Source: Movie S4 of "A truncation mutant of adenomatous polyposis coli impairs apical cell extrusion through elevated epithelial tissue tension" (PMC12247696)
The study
The authors ask whether changes in the APC (adenomatous polyposis coli) gene affect mechanical tension in epithelial sheets, and how such sheets deal with dying cells. They use a human breast epithelial line (MCF10A) and mouse intestinal organoids.

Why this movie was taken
It tests the response to single-cell injury in organoid tissue. Mouse small intestinal organoids were dissociated and grown as flat 2D monolayers on soft cross-linked basement membrane gel (about 400 Pa). Left panel (a): wild type. Right panel (b): APCfl/fl, in which Cre removed APC exon 14, leaving a truncated APC protein (580 amino acids). Green: GFP-CAAX, a membrane-targeted GFP outlining cells. White: Annexin V, a cell death marker. The nuclei of chosen cells were injured with a two-photon pulsed laser (790 nm), and confocal images were taken every 30 s. The printed clock (hr:min:sec) runs from 00:00:00 to 00:44:30. The injured cell is not marked in the frames supplied, and whether the first frame precedes injury is not stated. Scale bar 10 µm.

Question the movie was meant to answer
What happens to a laser-injured cell and its neighbours over time, and is it the same or different in the two genotypes?

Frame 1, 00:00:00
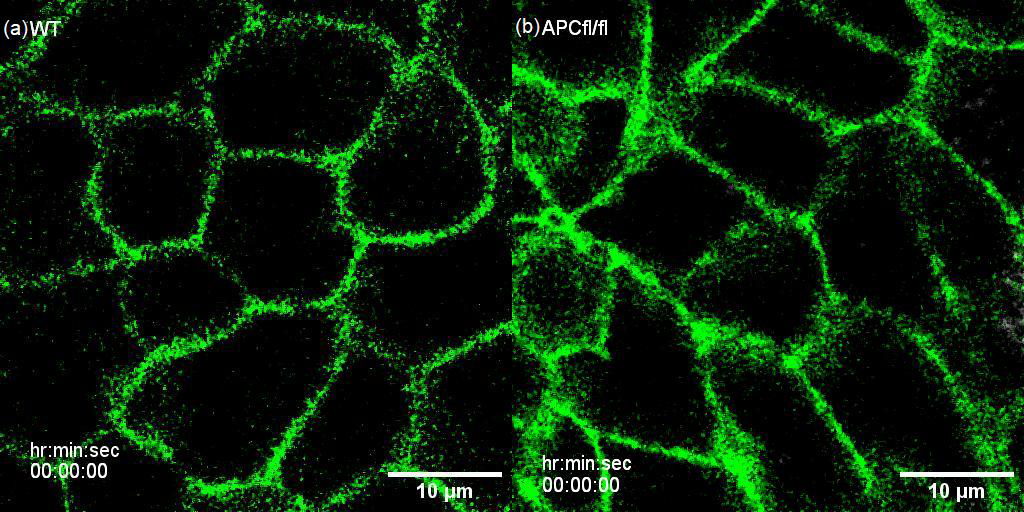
Both sheets are intact monolayers of mouse intestinal epithelium, in which each cell is joined to its neighbours by adherens and tight junctions that are tied to contractile actomyosin. In other epithelia, a dying cell and its neighbours assemble actomyosin around their shared borders, and the neighbours squeeze it out while closing in beneath it, so the barrier never opens. The two-photon injury to a nucleus tests whether this happens here, and whether truncated APC alters it. APC restrains β-catenin and also binds microtubules and actin regulators, so its loss could affect signalling, cell mechanics or both.

At this point no cell is visibly shrinking or being expelled. In the wild type, GFP-CAAX traces closed, mostly rounded polygons with gently curved borders, and no Annexin V stands out, so no cell is detectably exposing phosphatidylserine. The APCfl/fl cells are more angular and several are elongated, with long straight borders meeting at membrane-rich corners. Straight borders could mean higher junctional tension, but shape alone cannot establish that. Broad GFP haze over some cells probably reflects sloping or overlapping membrane in the optical section. Faint Annexin V patches at the far edge of the mutant sheet suggest a little debris or earlier death there, and need not mark the target.

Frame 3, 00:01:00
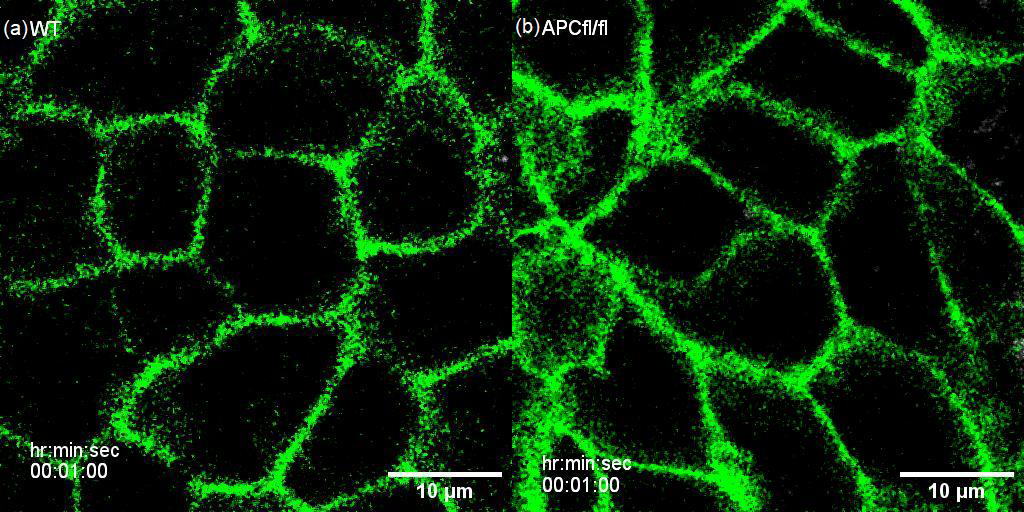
In each sheet one central cell enlarges and presses into its neighbours, and these are the best candidates for the injured cells. The wild-type cell's area grows from about 150 to 180 µm² in one minute and its lower border moves outward over the small cell beside it, while most surrounding cells keep or slightly lose area. The mutant cell grows by about a third, its borders bow outward, its outline rounds and the cell above loses space. The growth is spread over both 30-second steps, so the pulse probably came before or very close to the first frame, and neither early frame is a safe pre-injury baseline.

A plausible cause is that injury disturbs the cell's ion balance, so water enters and swells it, perhaps with a loosened cortex. A single optical section cannot measure volume, and a focal shift, suggested by sharper GFP-CAAX in the mutant, could contribute.

The junctional network holds, with no open gap and no extrusion yet. Neither candidate shows broad Annexin V labelling, only a faint speck at the mutant cell's border, so widespread phosphatidylserine exposure is not detectable.

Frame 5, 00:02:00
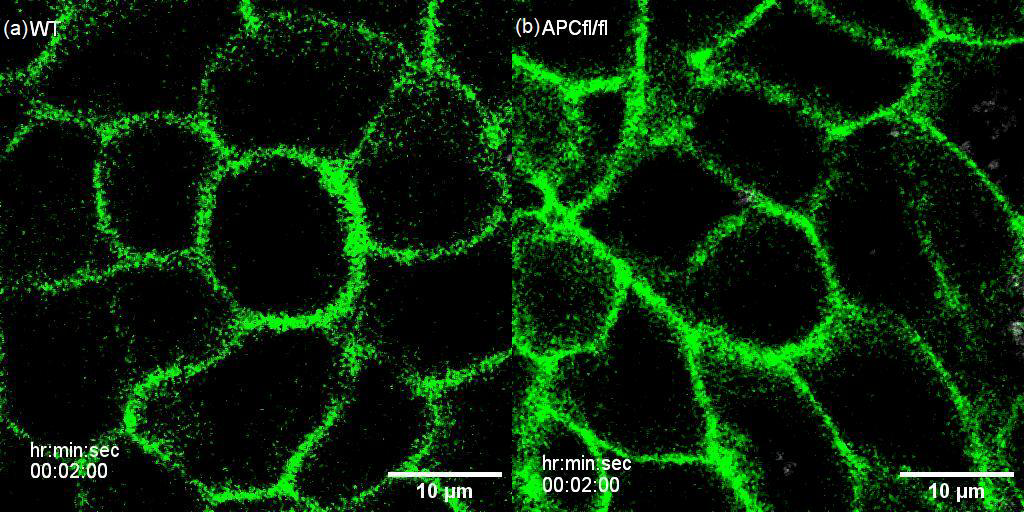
In both genotypes, the candidate injured cell is now rounding up while its neighbours stay attached. The wild-type cell changes from a polygon to a near-circle, mostly by 00:01:30: its flat upper border arches outward and its corners soften, but its overall span barely grows. The mutant cell also rounds, with its lower corner drawn in and its border with the diamond-shaped neighbour more sharply defined.

Rounding without clear further enlargement suggests that swelling has slowed and that cortical tension now dominates, probably through actomyosin activated by calcium entry or by RhoA. Internal pressure alone could also round the cell. GFP-CAAX thickens along the wild-type cell's shared borders, consistent with folded or overlapping membrane, but it does not report myosin and cannot tell whose cortex is pulling.

Neither cell has clearly begun to be squeezed out. The Annexin V speck beside the mutant cell brightens, then fades without spreading, so it is not evidence of general phosphatidylserine exposure. The early response looks similar in both genotypes.

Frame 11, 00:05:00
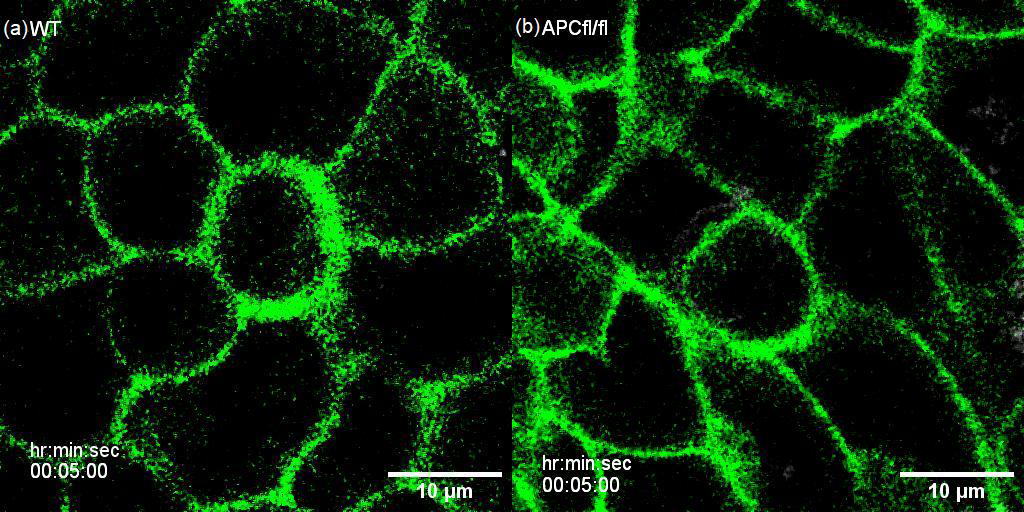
The wild-type injured cell has moved from rounding to constriction, and its neighbours take up the space it gives up. Its outline falls from about 170 µm² to 115 µm² between 00:02:00 and 00:05:00, while the cells to its left, above and to its right each widen and the small cell below, squeezed earlier, rounds out again. GFP-CAAX thickens around the whole shrinking cell, as expected if membrane is folding or tilting where the neighbours overlap it. Faint signal inside suggests its surface is doming into the section. Actomyosin contraction, by the cell, its neighbours or both, probably drives this, though water loss could contribute; no gap opens.

The APCfl/fl cell becomes more nearly circular, with a continuous outline, and also narrows, but by only about a quarter. Its neighbours barely gain area, so they are not moving in as the wild-type neighbours do. One cell per genotype cannot show that APC is the cause.

The Annexin V speck at the mutant cell's edge flickers but persists, and by 00:05:00 a faint arc lies beside it along the border with the diamond-shaped neighbour, suggesting local phosphatidylserine exposure.

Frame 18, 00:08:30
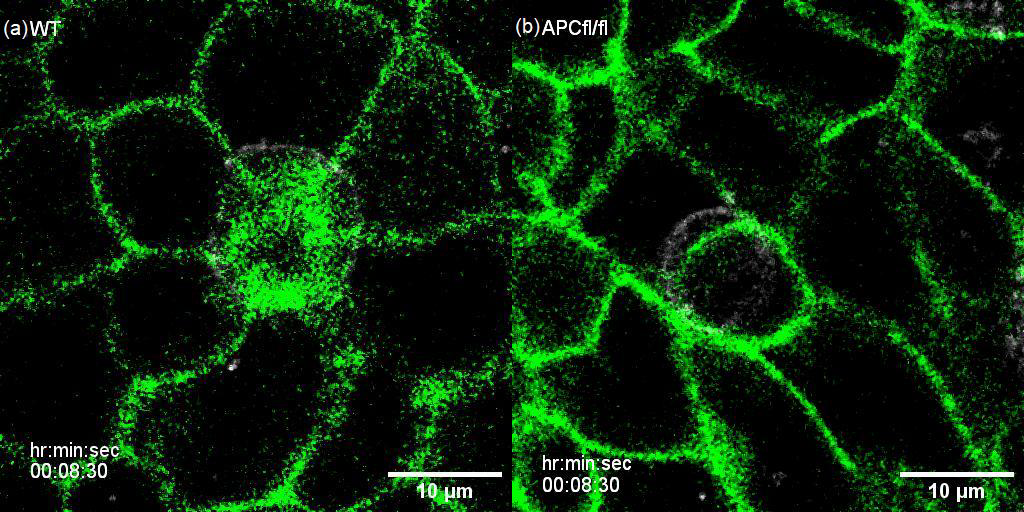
The wild-type injured cell is probably being extruded, because the opening between its neighbours' membranes is nearly closed at this level. GFP-CAAX moves inward from all sides, reducing the GFP-poor opening from about 75 µm² at 00:05:00 to roughly 20 µm² at 00:07:00 and about 10 µm² at 00:08:30. The neighbours' borders extend inward with it, which favours their membranes advancing beneath or around the cell, although the dying cell's own folded membrane may add signal. Annexin V becomes clear at about 00:07:00 and grows into a thin arc outside the GFP-rich area, showing phosphatidylserine exposure. A rounded cell body bulging over a narrowing base fits this pattern.

The APCfl/fl cell shows an Annexin V arc up to about two minutes earlier, yet its GFP outline narrows only from about 80 to 70 µm². The arc extends into a near-complete circle offset over the diamond-shaped neighbour, so it more likely outlines a bulging cell body or large bleb than a border. By 00:08:30 the labelling is about as strong in both sheets, so the cells are dying on similar schedules while only the wild-type opening closes quickly. The neighbours show no visible gap in either sheet.

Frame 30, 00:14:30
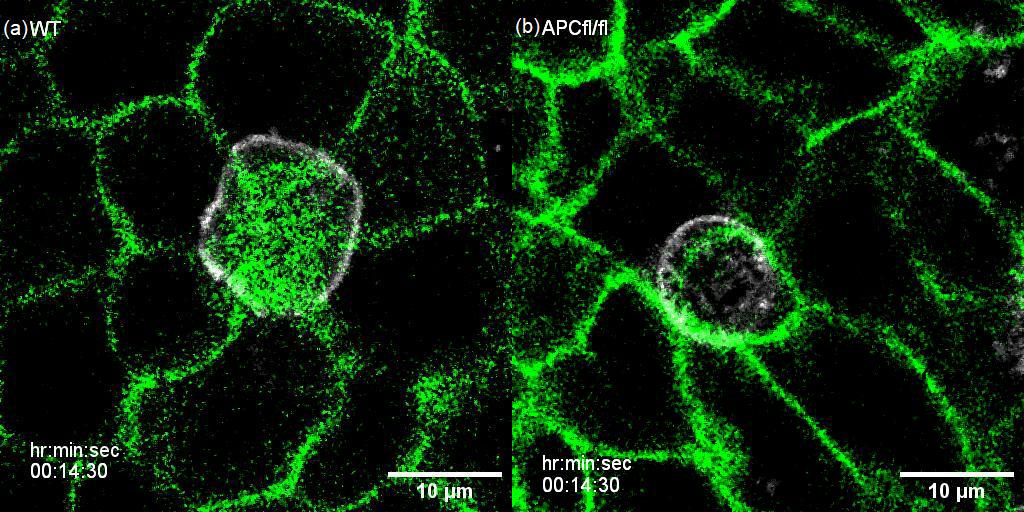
The wild-type neighbours now close beneath the injured cell, so it is being extruded without the sheet opening. The last GFP-poor opening disappears at about 00:10:00, and by 00:12:00 to 00:14:30 borders that used to stop at the injured cell run inside its Annexin V ring, with two upper borders meeting there. The Annexin V arc meanwhile spreads down both flanks into a nearly complete ring about 14 µm wide, weakest at its lower side. A broad body overlying a sealed base explains how the ring stays wide while the opening vanishes. The dense lower GFP-CAAX band disperses as new contacts form. In MDCK sheets, neighbours likewise seal the base beneath a laser-killed cell (PMC7810754), but here the section cannot give the direction or the force.

The APCfl/fl cell's Annexin V ring also brightens, and labelled mesh appears inside it. This could be folded surface membrane, or internal membranes reached through a leaky plasma membrane. Its GFP outline falls only from about 70 to 60 µm² and its upper side becomes patchy. No neighbour border crosses the ring, so closure beneath this cell lags far behind although death signalling is well advanced.

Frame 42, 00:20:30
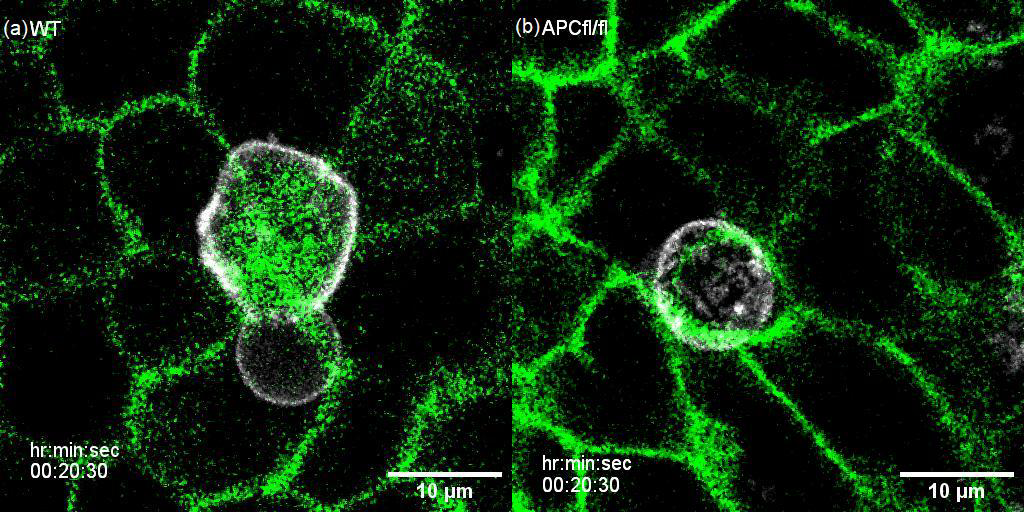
The wild-type cell, with its neighbours closed beneath it, now shows a bleb as it dies. A faint Annexin V arc appears at 00:15:30 beyond its lower side, where ring labelling was weakest, and becomes a clear sphere by 00:17:30. Its width is already about 8 µm in the first arcs and about 8.5 µm afterwards, so what increases is mainly Annexin V labelling; most of the inflation probably came before the membrane could be seen. Intracellular pressure probably pushed membrane off a weakened cortex. In blebbing cells, a rebuilt cortex usually retracts a bleb within one to two minutes (PMC4632591), and this one does not retract. It carries little GFP-CAAX, which suggests thin, unfolded membrane. A GFP-CAAX band in line with a neighbour's border crosses one side of it, so it probably bulges over living cells rather than opening a gap. The main body tapers toward the bleb but stays about 14 µm wide, with a brighter, nearly closed ring.

The APCfl/fl ring and its internal mesh also brighten, with little change in size, and the GFP-poor interior stays open at about 55 to 60 µm². The mesh, absent from the wild-type bleb, favours a cell body over a simple bleb. Neither cell has floated away.

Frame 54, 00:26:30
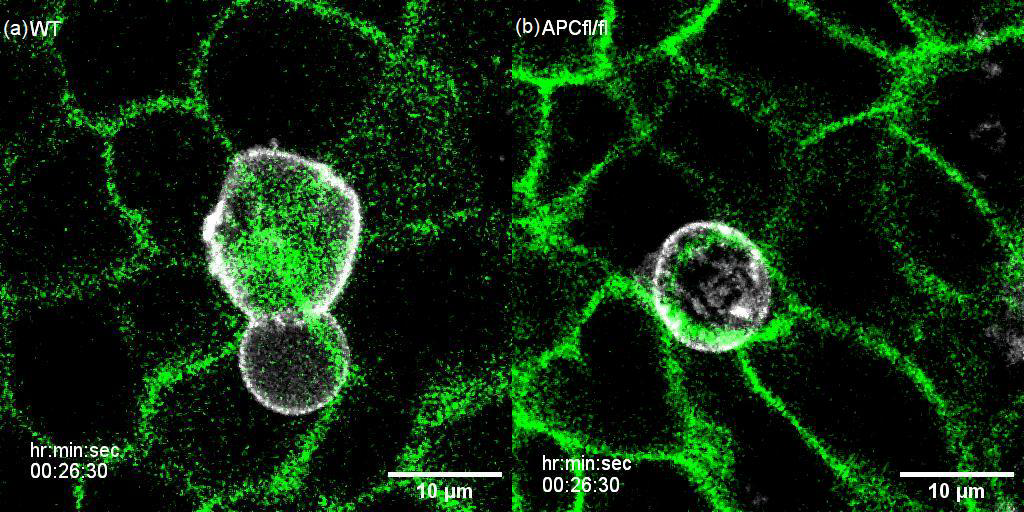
Both dying cells have reached a slow, late phase: phosphatidylserine exposure keeps increasing while their shapes hardly change. The wild-type bleb's Annexin V rim brightens from faint to nearly as strong as parts of the main body's, so either lipid scrambling is catching up on this membrane or Annexin V is still binding. The bleb widens only slightly, to about 9 µm, and never retracts, suggesting that pressure is almost balanced by membrane tension and that no contractile cortex has rebuilt. The main body stays about 14 µm wide. Its GFP-CAAX thins near the upper edge, leaving a faint Annexin V haze, which could be curved surface above the section or early membrane leakage. A sharp GFP-CAAX band runs from a neighbour's border across the bleb and into the membrane gathered under the body, so the living cells' contacts remain in place beneath this extruded remnant.

The APCfl/fl ring brightens and thickens at a steady size of about 10 µm, and its internal mesh persists with a growing bright patch. Its GFP-poor interior does not shrink, and neighbour borders still stop at its edge. Closure has therefore stalled rather than merely been delayed over this interval.

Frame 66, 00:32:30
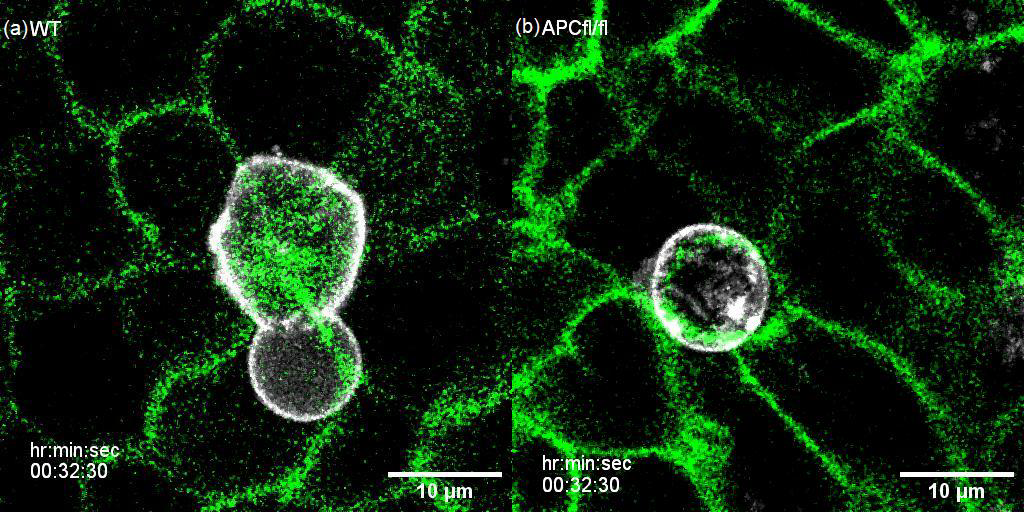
Both injured cells are now largely static remnants that keep binding Annexin V, but they sit differently in their sheets. The wild-type bleb stays near 9 µm while its rim brightens further, so pressure and membrane tension still seem balanced and the neck has not pinched off. Diffuse Annexin V inside the bleb becomes slightly stronger, as does the haze in the main body. This suggests either probe leaking through damaged membrane or signal from curved surface above and below the section. The GFP-CAAX junction band still passes under the bleb into the membrane beneath the body, so the extruded cell rests on a closed sheet. Its wide Annexin V outline is the body above, and need not narrow once the base has been sealed.

In the APCfl/fl cell, the ring keeps its size while a bright patch of Annexin V in the internal mesh more than doubles in area. This modestly favours access to internal membranes, though folded surface remains possible. The GFP-poor interior stays at about 60 µm², and neighbours make no new convergence, so the dying cell still occupies its place in the epithelium. Neither sheet shows a visible gap.

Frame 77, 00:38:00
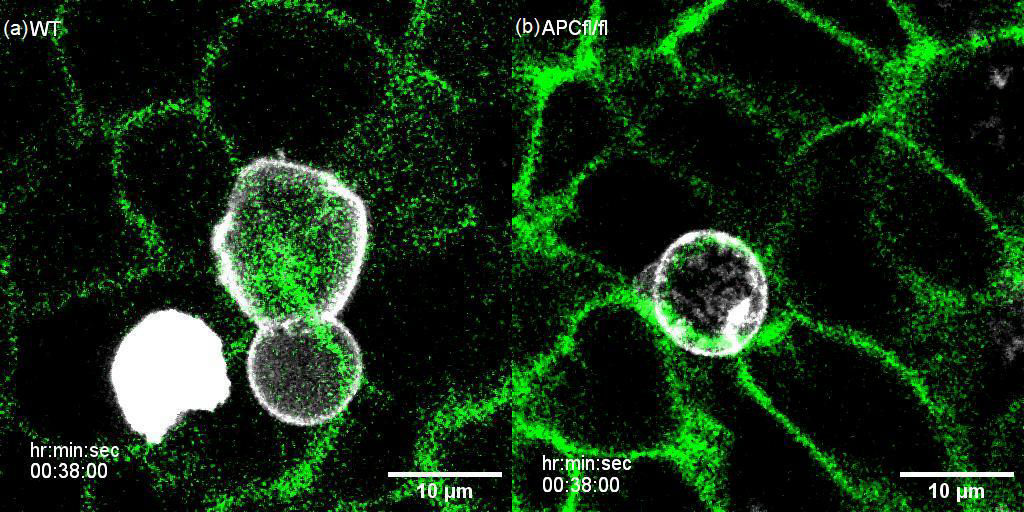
Neither injured cell advances in this interval: both remain swollen remnants attached to their sheets. The wild-type body and bleb keep their sizes, about 14 and 9.5 µm, and stay joined above the neighbours' closed contacts, so this cell has been extruded but not shed. In the APCfl/fl cell the ring is also steady and its interior stays open to the same extent. Its Annexin V mesh keeps its texture, while the bright patch enlarges only slightly.

The intensely labelled body in the wild-type sheet is probably not a newly dying neighbour. It enters from outside the field by 00:37:00 and travels at least 10 µm by 00:38:00, coming to lie beside the bleb. The cell it crosses had no Annexin V beforehand, and its borders were undisturbed at 00:37:00. Attached epithelial cells do not move this fast, so it is most likely an older, shed corpse drifting over the sheet. Its solid labelling suggests a permeable membrane, although signal saturation hides internal structure.

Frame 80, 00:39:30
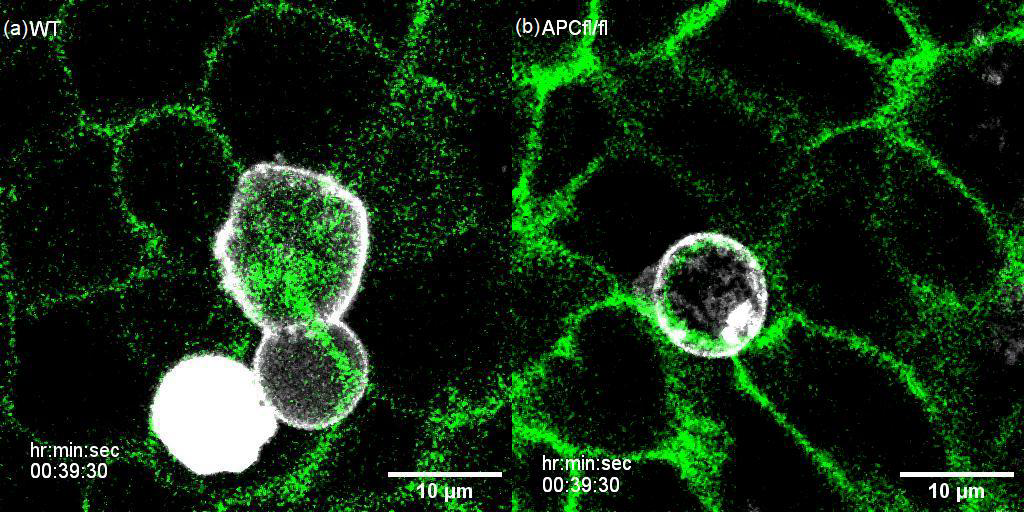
Neither injured cell progresses, but the drifting corpse now meets the wild-type bleb and shows how these remnants sit on the sheet. The corpse touches the bleb by 00:38:30, then moves around its flank, travelling about 5 µm in all while its notched side turns and its outline becomes rounder. This fits a loose body rolling in the medium. The cell it uncovers has no Annexin V labelling, which strengthens the case for an older shed cell rather than a dying neighbour.

The bleb shifts by only about half a micrometre, keeps its round outline and stays joined to the body, so its membrane still holds tension and the neck is not easily broken. The GFP-CAAX band across the neck and bleb does not move or break as the corpse presses past, and it stays in line with the neighbours' border beyond. This supports a junction of living cells beneath the bleb, though folded membrane of the dying cell is possible.

The APCfl/fl ring stays near 10 µm, with its internal mesh, bright patch and open GFP-poor interior retained. Shedding remains unseen in both sheets.

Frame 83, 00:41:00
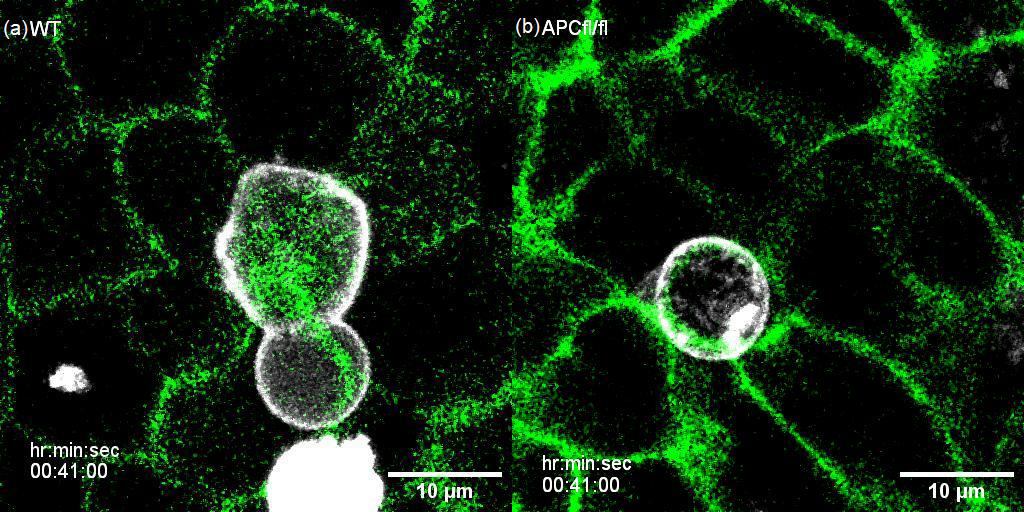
The wild-type remnant stays put while the drifting corpse rolls past it and lets go, so the two are not firmly stuck together. The corpse travels about 12 µm around the bleb's lower side, its notch turning as it goes, and by 00:41:00 a narrow space separates them. The bleb is neither dragged nor deformed, keeps its width near 9.5 µm and remains joined to the body.

The corpse's departure uncovers a continuous neighbour border, with no Annexin V, that curves up toward the neck. It approaches the GFP-CAAX band that crosses the bleb and runs on into the membrane gathered under the main body. Two living borders therefore converge at the foot of the remnant, which supports a sheet that is continuous beneath both bleb and body.

A small Annexin V-positive fragment appears suddenly at 00:41:00 over another wild-type cell whose borders are undisturbed, so it is probably drifting apoptotic debris rather than new death. The APCfl/fl ring, mesh and bright patch are essentially unchanged, and no border crosses beneath them.

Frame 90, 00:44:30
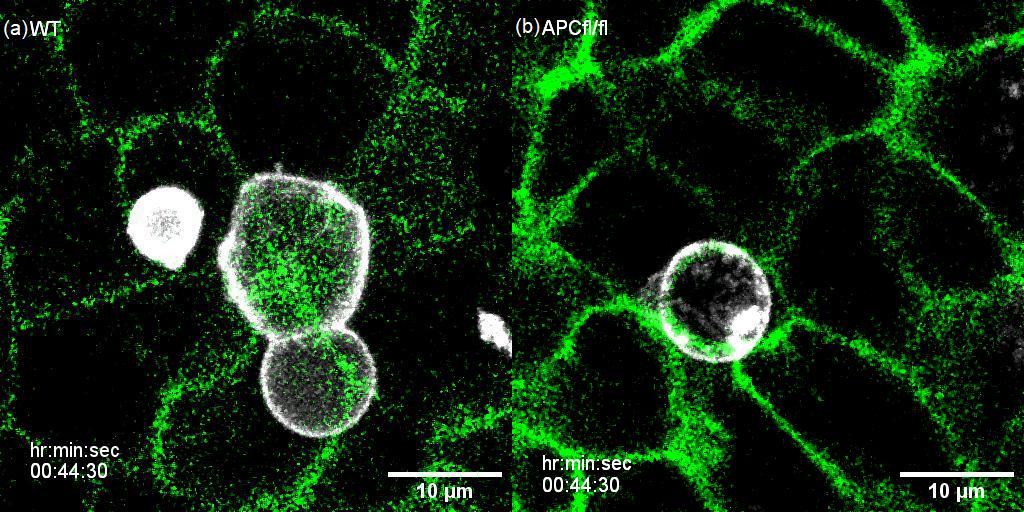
By the end of the recording neither injured cell has been shed, but the two epithelia have dealt with them differently. In the wild type, neighbour borders still converge beneath the Annexin V-positive body, so this cell is extruded and sits on a closed sheet. In APCfl/fl the ring still encloses a GFP-poor interior of roughly 60 to 70 µm², neighbour borders stop at its edge, and the dying cell keeps its place in the sheet. The wild-type body and bleb keep their sizes and stay joined, moving less than about 1 µm, roughly in step with the surrounding borders. The mutant ring and mesh persist while the bright patch enlarges a little.

Loose debris behaves very differently. The large corpse leaves the wild-type field after 00:42:30, while the small fragment crosses several cells and passes below the bleb to the far side. A second, budded corpse enters by 00:42:30 and drifts more than 10 µm to lie near the main body by 00:44:30. Their broadly shared direction suggests flow in the medium, and the borders they cross remain intact.

Both remnants therefore still hold to their sheets, the mutant one as an unextruded cell. The contrast fits weaker extrusion with truncated APC, though one cell per genotype cannot prove it.

